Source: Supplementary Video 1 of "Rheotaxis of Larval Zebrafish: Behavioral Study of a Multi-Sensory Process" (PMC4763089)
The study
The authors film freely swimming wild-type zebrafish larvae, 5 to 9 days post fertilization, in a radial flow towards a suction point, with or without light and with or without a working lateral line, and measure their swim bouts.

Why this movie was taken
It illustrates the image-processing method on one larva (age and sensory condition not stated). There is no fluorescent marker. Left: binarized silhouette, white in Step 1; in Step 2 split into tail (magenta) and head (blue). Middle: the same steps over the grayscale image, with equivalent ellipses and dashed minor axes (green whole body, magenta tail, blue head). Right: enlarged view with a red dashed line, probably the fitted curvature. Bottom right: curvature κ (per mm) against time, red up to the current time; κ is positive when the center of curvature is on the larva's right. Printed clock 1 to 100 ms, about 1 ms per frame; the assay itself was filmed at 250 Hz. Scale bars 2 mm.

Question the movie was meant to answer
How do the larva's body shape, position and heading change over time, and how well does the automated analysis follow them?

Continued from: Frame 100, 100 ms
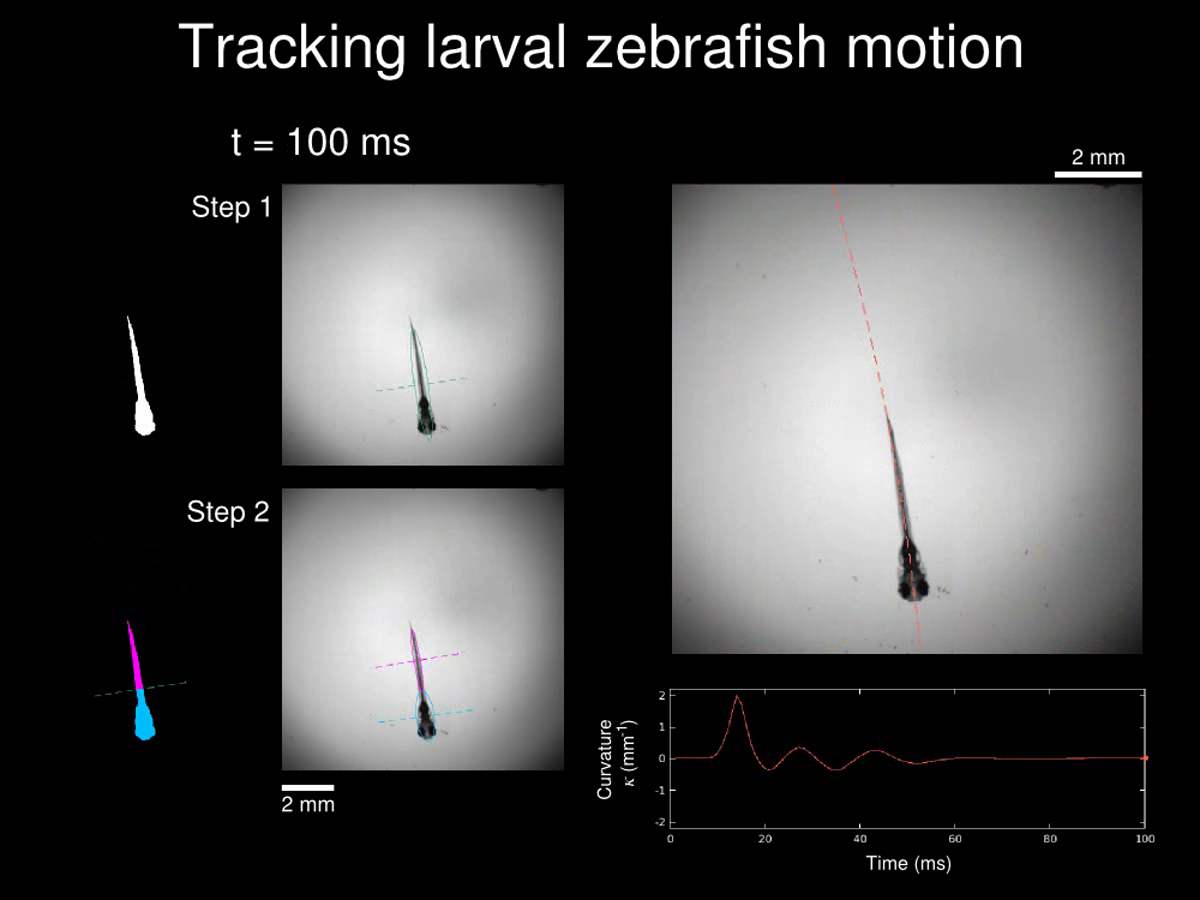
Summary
The larva performs one complete swim bout: rest, turn, propulsion and glide. It rests straight until about 8 ms. Right-side muscle then probably shortens, bending the trunk and swinging the head about 80° right by 14–15 ms with little forward travel. The bend runs tailward as the front trunk bends left (18 ms). In other work, hindbrain commands start such bouts, and spinal circuits alternate the two flanks while sending bends tailward.

Weaker alternating bends follow, with leftward κ extremes near 21, 35 and 52 ms and rightward ones near 27 and 43 ms. Strong propulsion begins with the 18–21 ms stroke. The beat period lengthens from about 13–14 to 16–17 ms, suggesting fading spinal drive. By 65–67 ms the tail is nearly straight, and the larva glides, slowing, through 100 ms. Its centre has moved about 4.5 mm, roughly one body length, and its net right turn is just under 30°.

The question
The movie answers clearly for position and heading, but only partly for body shape. The larva turns sharply (9–15 ms), loses much of that turn in recoil (16–21 ms), swims forward with an oscillating head (21–52 ms), then glides on a stable heading (69–100 ms). Head and tail ellipses track orientation, bend side and beat timing well. Their single curvature fails when the body forms an S: κ is near zero at 18, 24 and 48 ms despite a bent tail, and the circle departs from the rear tail at 21 and 35 ms. The fit is faithful at 1, 69 and 100 ms. One larva, with no independent measurement, cannot establish accuracy or explain rheotaxis.

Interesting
First, the opening right bend is over five times stronger than later right bends by κ, though only about two to three times by the bend of the body itself, while left bends at 21 and 35 ms are alike. A separate turning command may be added to a nearly symmetric spinal rhythm, as ventromedial spinal projection neurons do in visually guided and spontaneous turns (PMC3752323). Those first cycles last about 59 ms, however, against roughly 13 ms between the first two right peaks here. The large bend, counter-bend and fast strokes of falling amplitude look more like a startle (PMC3281131), so escape neurons are the rival. Confidence is moderate to low; imaging or ablating each group during such bouts would test it.

Second, the right bend due near 60 ms appears only as a faint bend in the front of the tail that κ misses, while the left curl dies out at the tip. Motor drive may fade before movement does, leaving mostly passive straightening. I am moderately sure. Muscle recordings from both flanks, timed against tail motion, would show when drive stops.

Third, the right pectoral fin opens from about 35 ms, reaches furthest near 39 ms and folds by 43–44 ms, opening while the tail is bent left and closing as it comes right. In other work larvae open the fin opposite the tail bend in slow swimming and keep fins folded in fast swimming (PMC3281131), so this may mark a change from fast to slower swimming. Passive opening is possible, and confidence is low from one event. Higher-magnification filming of many bouts with fin muscle recording would discriminate.

